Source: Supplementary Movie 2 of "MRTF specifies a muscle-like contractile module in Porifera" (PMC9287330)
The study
The authors grow small, transparent freshwater sponges (Ephydatia muelleri) from gemmules in dishes and ask how their whole-body movements are produced and regulated. Water enters these sponges through surface pores, passes through incurrent canals and chambers of flagellated cells, and leaves through excurrent canals and an osculum.

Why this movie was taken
It tests a drug that alters calcium inside cells. Thapsigargin blocks the SERCA pump, which loads calcium into the endoplasmic reticulum, so it should raise cytoplasmic calcium. The stated final dose is 1 nM. One whole sponge is filmed on an inverted microscope in transmitted light, in greyscale, with no fluorescent marker; one panel. The printed clock runs from 00:00 to 60:00, apparently minutes:seconds, with about 20 s between frames. The methods describe 5 min of imaging before the drug is added, but the frames shown do not mark when it was added. No scale bar. The last frame has a horizontal band of noise, apparently a file fault.

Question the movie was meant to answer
What, if anything, changes in the sponge's body and canals over the hour, and when and where?

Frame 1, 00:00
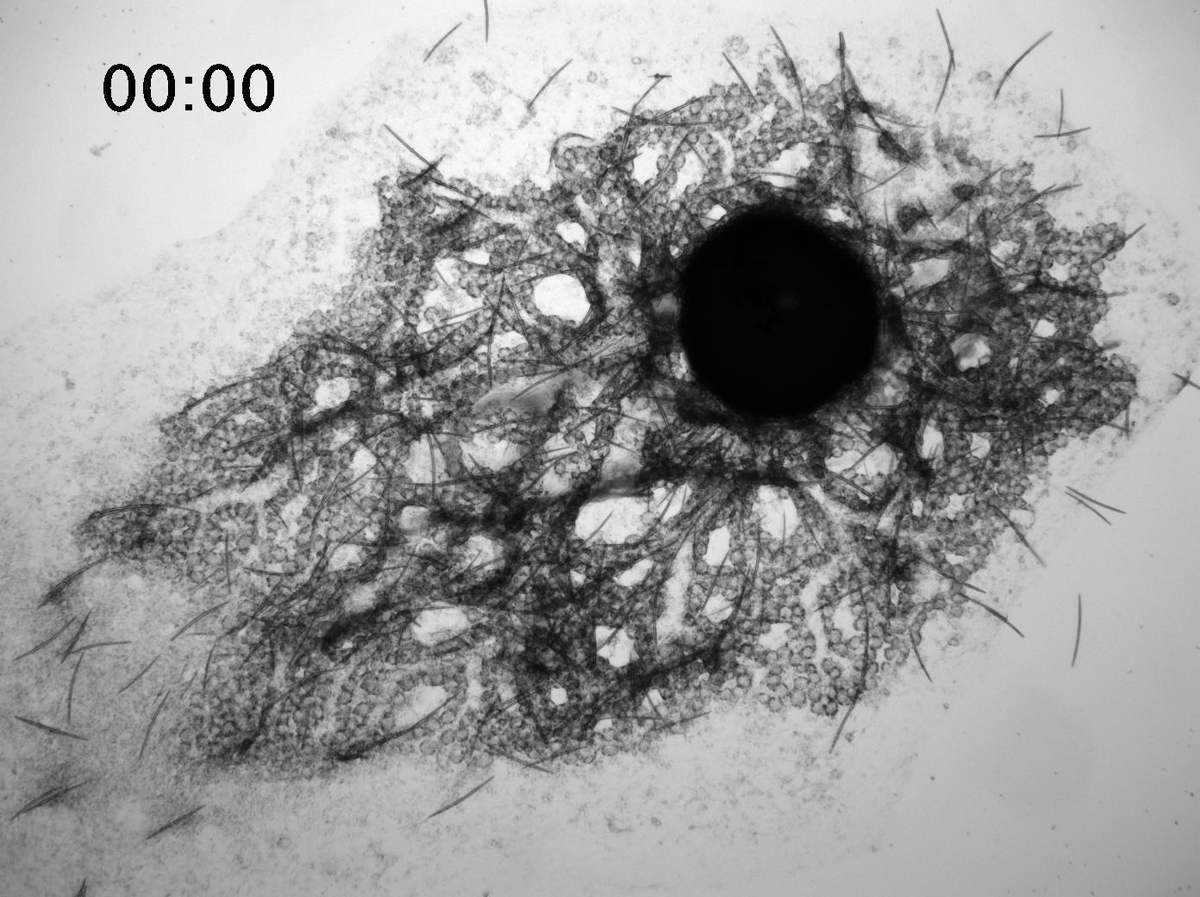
This young sponge is a living filter that has grown out from its gemmule, whose opaque husk is still embedded in the body as the dark sphere. Around the husk lies the choanosome, packed with small round bodies that are most likely choanocyte chambers, where flagella normally drive water from the incurrent to the excurrent canals and out through the osculum. Needle-like siliceous spicules, some bundled into struts, support the tissue, and a thin, nearly transparent skirt of pinacocytes and scattered cells spreads beyond it over the dish.

Sponges have no muscle or nerves. In other work, the pinacocytes that cover the body and line its canals contract with actomyosin, which calcium can activate. Blocking SERCA lets calcium leak from the endoplasmic reticulum without being pumped back, so thapsigargin asks whether that calcium is enough to set off contraction.

For now the sponge looks relaxed: many clear spaces, probably canals and other water-filled cavities, stand open among the chambers, including large ones beside and below the husk. Transmitted light cannot separate incurrent from excurrent spaces with certainty here, I cannot identify an osculum, and a single frame shows neither flow nor movement. This is the baseline, probably before the drug.

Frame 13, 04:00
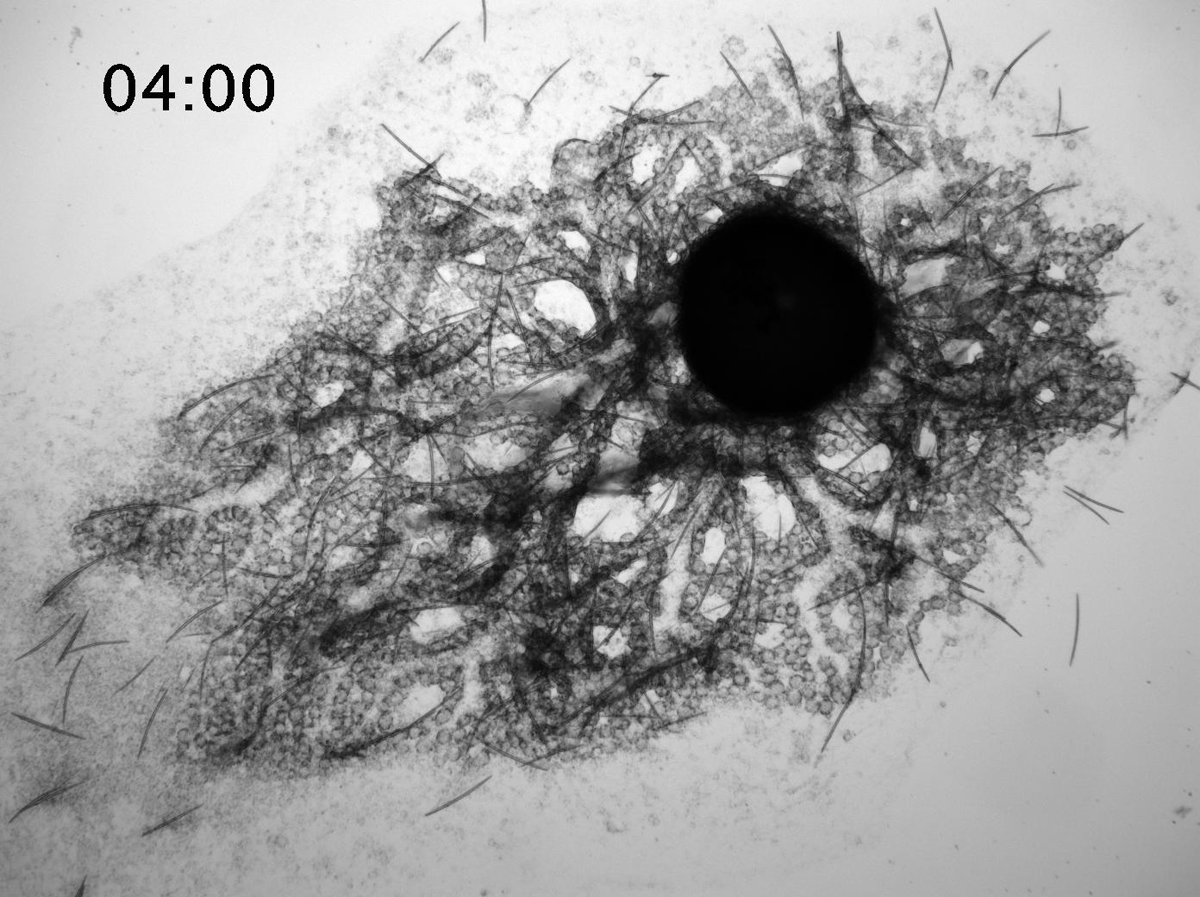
The sponge begins to deform: slowly at first, then abruptly. Over the first 03:20 its choanosome keeps its outline and most cavities stay open, but tissue beside the husk already creeps, and the rounded cavity there enlarges by about a fifth and starts to turn oblique. Between 03:40 and 04:00 the change spreads through the body and speeds up by about half. Several small spaces toward the periphery narrow or dim, a cavity just below the husk and a channel running outward from it look wider, and the dark clumps of tissue above the husk pale and thin.

This mixture of opening and narrowing could mean that pinacocytes are beginning to tighten some compartments and pushing water into others. In other work, *Ephydatia* contractions squeeze the incurrent spaces while the excurrent canals swell (PMC11883242), but I cannot assign these spaces to either system. The whole sponge also shifts very slightly, so pipetting in the drug could have disturbed it, although gentle mixing with a pipette did not trigger contraction in that other work. The slow lead-in speaks against a single jolt. The change alone does not yet show a calcium-driven response; the basal skirt remains spread.

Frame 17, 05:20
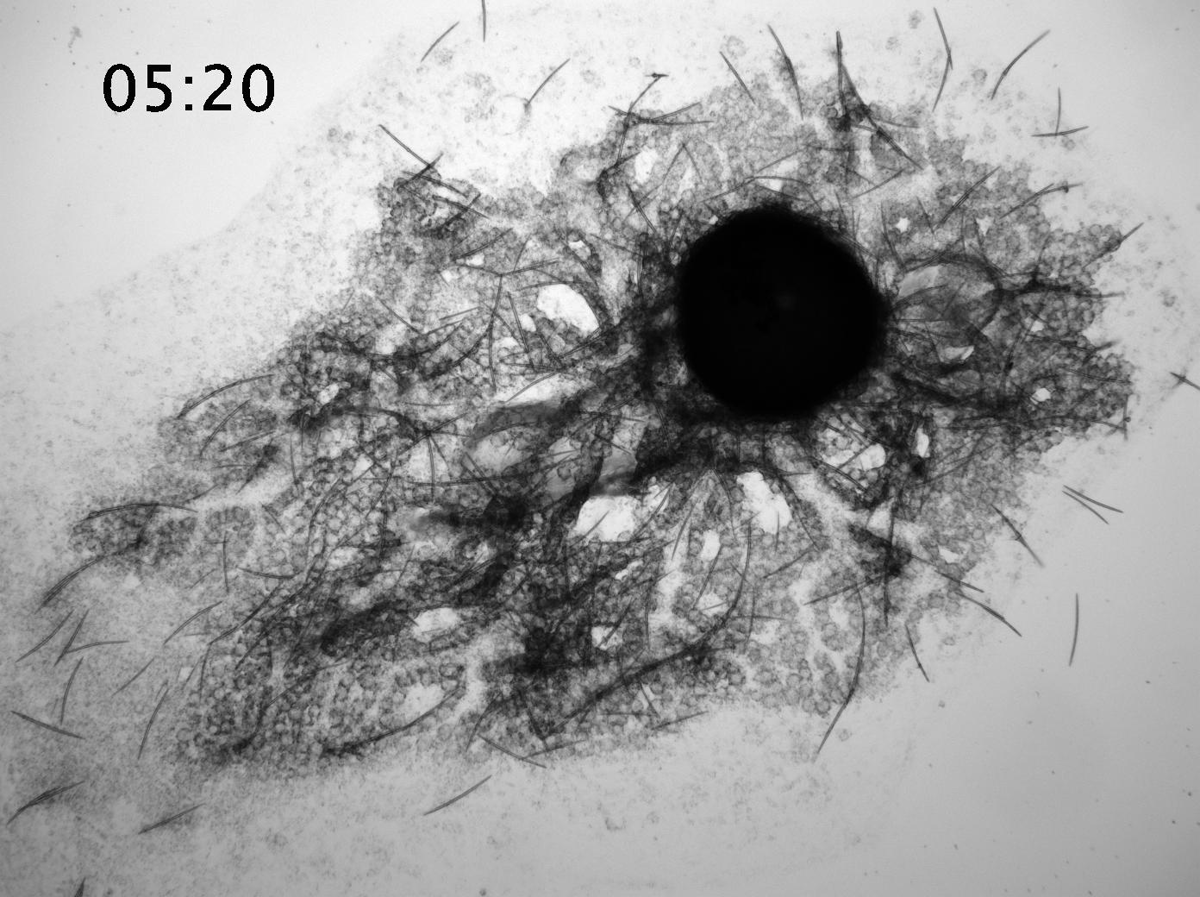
The sponge now seems to be carrying out a coordinated deformation: some water spaces close while others fill. Beside the husk, on the side away from the oblique cavity, a translucent compartment emerges as a rounded balloon. It has reached its full breadth by about 04:20, and after that its wall only becomes darker and sharper. A fold-edged channel on the opposite side of the husk is also reshaped. Over the same 80 s, the small openings above the husk and between the peripheral chambers shrink or disappear, a thin-walled lobe at the choanosome's edge flattens onto its chambers, and the oblique cavity and one large cavity below the husk narrow.

The steady progression makes a one-off jolt or focus jump a poorer explanation for the change at 04:00, although some chambers blur as tissue probably shifts in depth. Contracting pinacocytes are probably squeezing water out of some spaces and distending others; the balloon may be an excurrent canal or a raised, thin-walled outlet. The trigger remains open: if the stated 5 min baseline applies to this clock, the movement began before thapsigargin, so it could be spontaneous. The choanosome's outline otherwise barely moves and the basal skirt stays put, so the change is mainly internal.

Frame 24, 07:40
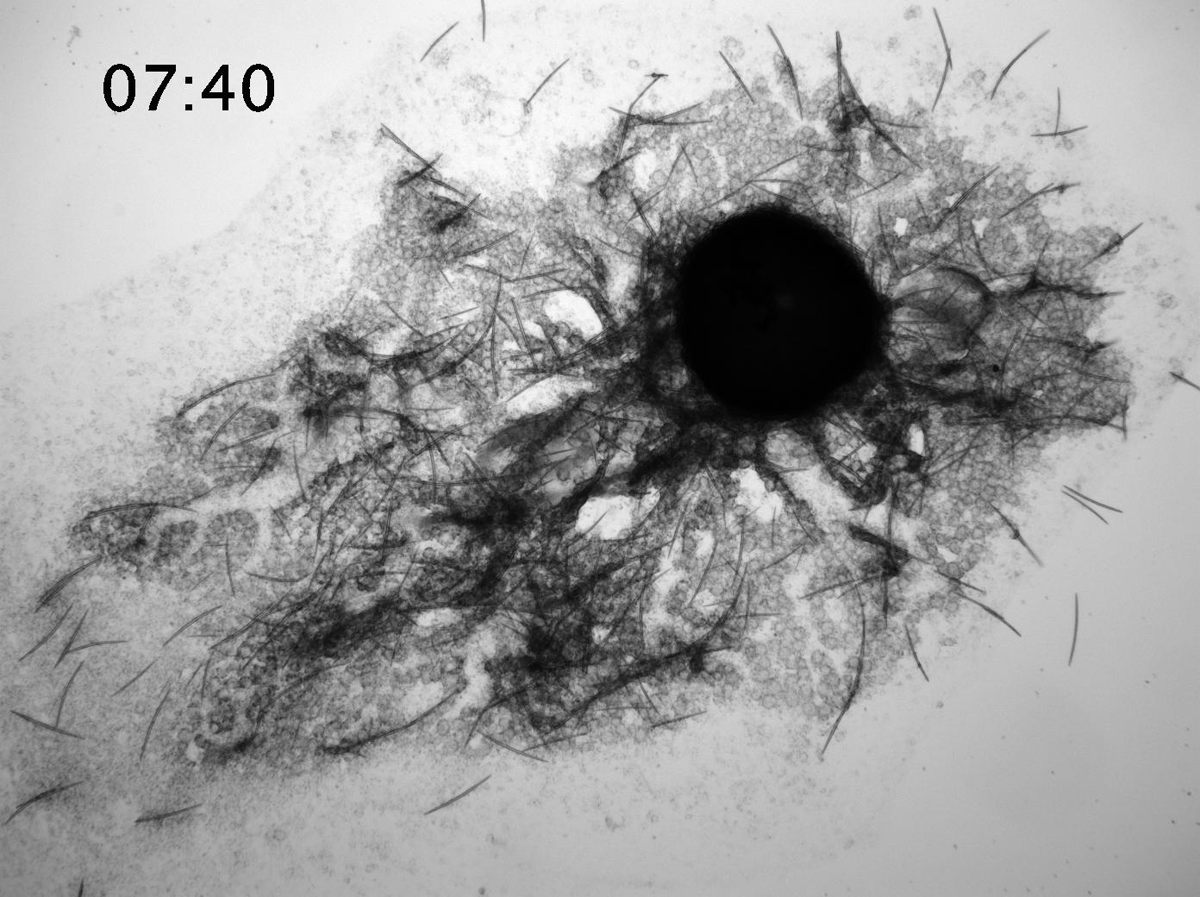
The sponge carries its internal deformation further at a somewhat lower pace: the change was fastest near 04:00 to 05:00, but between 06:40 and 07:40 it still continues at well over half that rate. Several small, sharp openings close, notably between the husk and the nearby edge and in the lower choanosome, and the large cavities below the husk narrow further. Meanwhile, clear lanes widen between groups of chambers toward the periphery, the crescent-shaped space beside the fold-edged channel opens, and a rounded translucent compartment appears just under the husk. The balloon is no longer inflating; its wall draws back slowly toward the husk.

Closing pockets alongside filling lanes supports water moving between compartments, probably from incurrent spaces into excurrent canals. Tissue also gathers darkly along spicule bundles as outlying chambers pale and spread, as if the covering pinacocyte layers were pulling down onto the skeleton; a change in depth could contribute.

The contraction is thus still running. It continues a movement already under way at 04:00, so drug action is not needed to explain it, though thapsigargin could now be prolonging it. The outer margin and basal skirt stay put.

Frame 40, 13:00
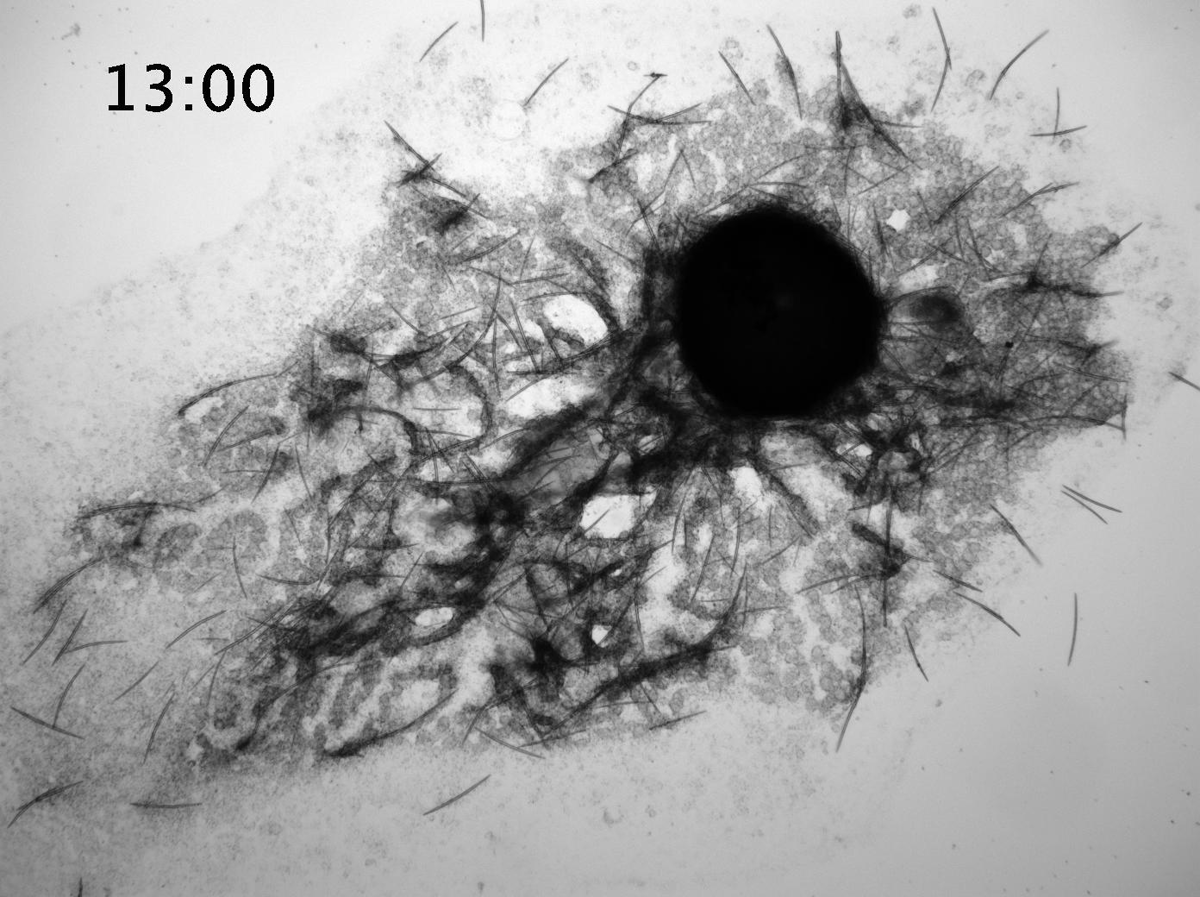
The sponge goes on contracting, now more slowly, through 13:00. In the choanosome outward from and below the husk, clear lanes keep widening as chambers draw into clumps and branching cords, and tissue gathers more darkly along the spicule bundles. A small opening also appears low in the choanosome, while the pocket just below the husk narrows. The two large spaces beside the husk stay open.

The balloon behaves differently: its wall draws in at a steady rate, and from about 09:20 its outer part darkens and folds, so that by 13:00 it is only about half its greatest breadth. Its water has probably drained into connected canals or out of the body, though I see no outflow. Since the lanes keep widening meanwhile, the sponge has not begun a uniform recovery. In other work, an *Ephydatia* contraction includes a contracting osculum and canals that first inflate and then empty (PMC3890488), so a shrinking outlet chamber would fit, but that identity is a guess.

The pinacocytes are probably holding or increasing tension. If the 5 min baseline applies, thapsigargin is now present, and raised calcium could sustain that tension, but a long spontaneous contraction remains possible. The basal skirt stays largely attached.

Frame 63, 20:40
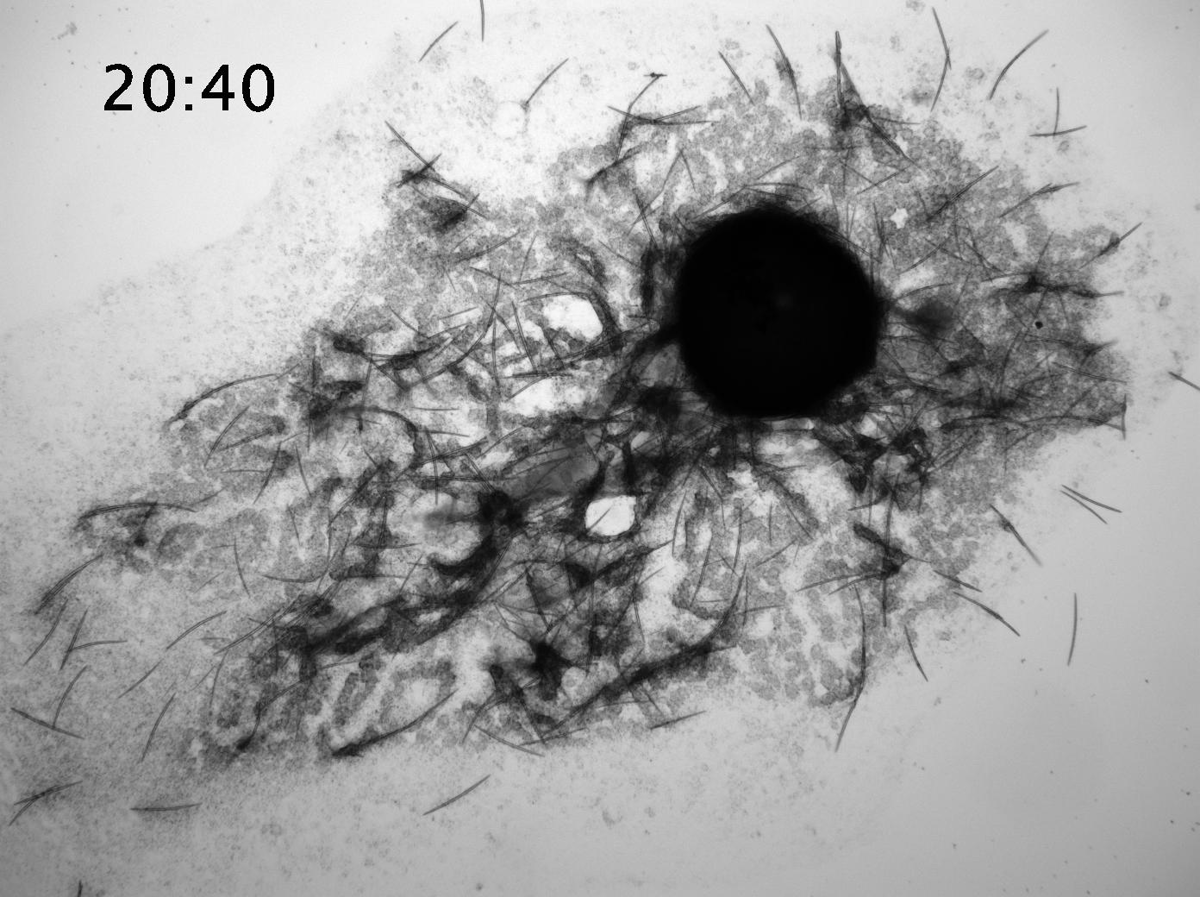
The sponge stays contracted and tightens slowly, with no sign of recovery. Several of its remaining sharp openings shrink gradually: the pocket just below the husk is reduced to a ragged remnant, and the small opening low in the choanosome, which was visible at 13:00, has almost closed. The large cavity below the husk becomes smaller and rounder, and the spaces beside the husk narrow.

Outward from these, the lanes between chambers stay open and the cords of chambers stand out more clearly, so the sponge is not emptying evenly. Pinacocytes lining the shrinking spaces are probably still pulling, like a slow purse string, while the lanes, perhaps excurrent canals, retain water. The balloon goes on shrinking and is now a small dark remnant, about a quarter of its greatest breadth.

This movement has now lasted more than 16 minutes. Sustained cytoplasmic calcium from SERCA block could hold actomyosin active, but in other work untreated *Ephydatia* contraction cycles can also last tens of minutes. The basal skirt remains attached, so the response is still internal.

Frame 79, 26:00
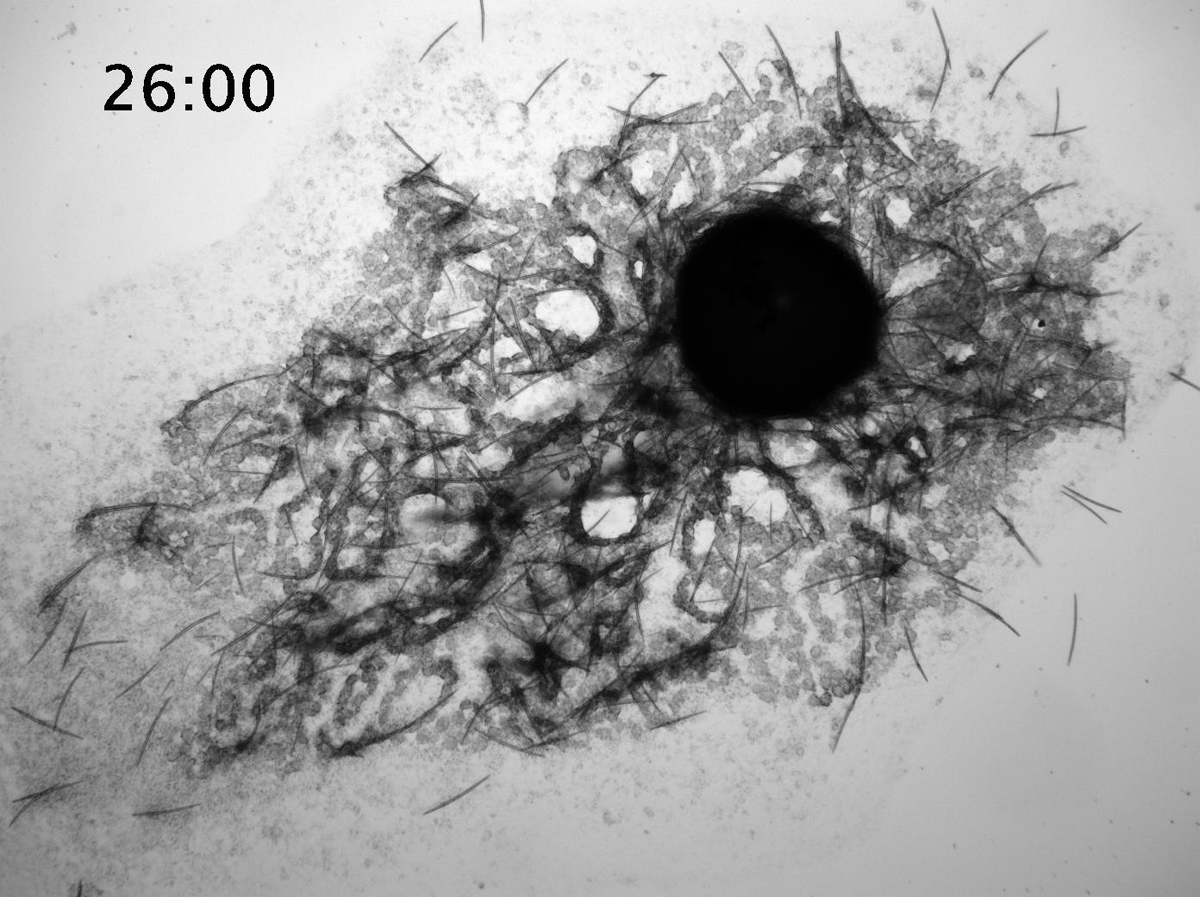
The sponge now begins to relax, reversing much of the long contraction. From about 22:20, small openings reappear beside the husk and then across the choanosome; by 26:00 the ragged pocket below the husk is a broad cavity again, and the large cavities nearby have widened and rounded. Chambers stand out as separate beads where they were packed or blurred, as expected if tension in the pinacocyte layers falls and water re-enters the tissue, though some sharpening may come from tissue moving in depth.

The balloon re-expands at the same time. From about 22:00 its dark remnant loosens and its wall moves outward, faster than it had shrunk, and by 26:00 it is again a rounded, thin-walled outline close to its former breadth, paler than before. Its refilling in step with the reopening cavities suggests that it is a compliant, thin-walled part of the water system, perhaps a canal chamber or outlet.

If thapsigargin is present, it has not locked the sponge in contraction. Cells could be exporting calcium through the plasma membrane, or the low dose may block SERCA only partly; a spontaneous cycle also fits. The basal skirt stays spread.

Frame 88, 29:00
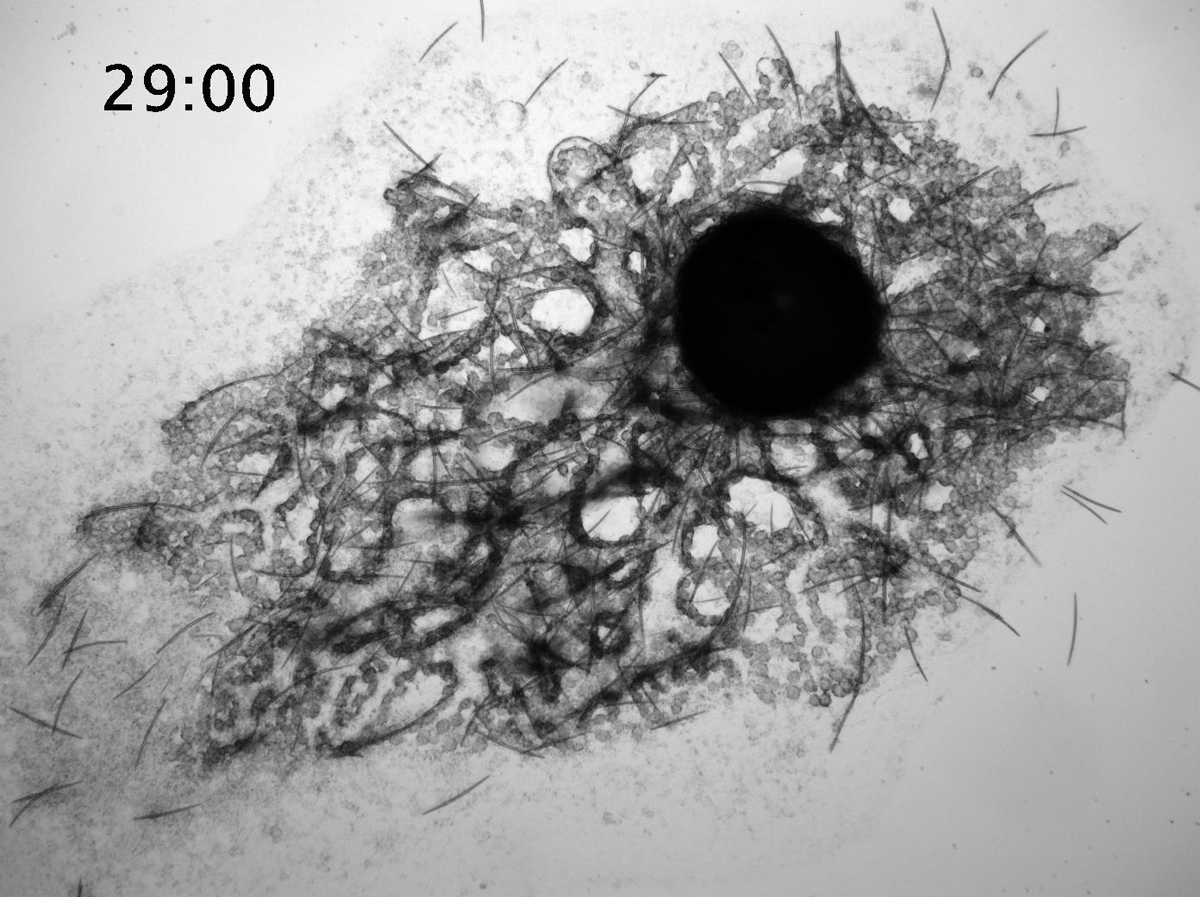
The sponge keeps relaxing, and the reopening spreads through more of the choanosome. The cavity between the oblique cavity and the outer edge clears and widens, one of the large cavities below the husk broadens, and new openings appear among the chambers toward the opposite edge. Chambers there and above the husk stand out as separate beads, consistent with water refilling the spaces around them as pinacocyte tension falls.

Thin-walled parts of the body refill too. The balloon keeps expanding and reaches slightly beyond its former breadth; its wall grows fainter as it stretches outward. On the other side of the husk the fold-edged channel dims as a translucent sheet and fold sweep across it, probably the moving edge of a second thin-walled compartment. At the choanosome's edge above the oblique cavity, a rounded, thin-walled lobe swells again; it was there at 00:00 and had flattened during the contraction. These are probably pinacocyte-walled blisters or outlets that pressure inside the sponge keeps stretched, though I cannot trace their connections.

Continued recovery argues against calcium-driven contraction being locked on, but cannot separate a weak drug effect from a spontaneous cycle.

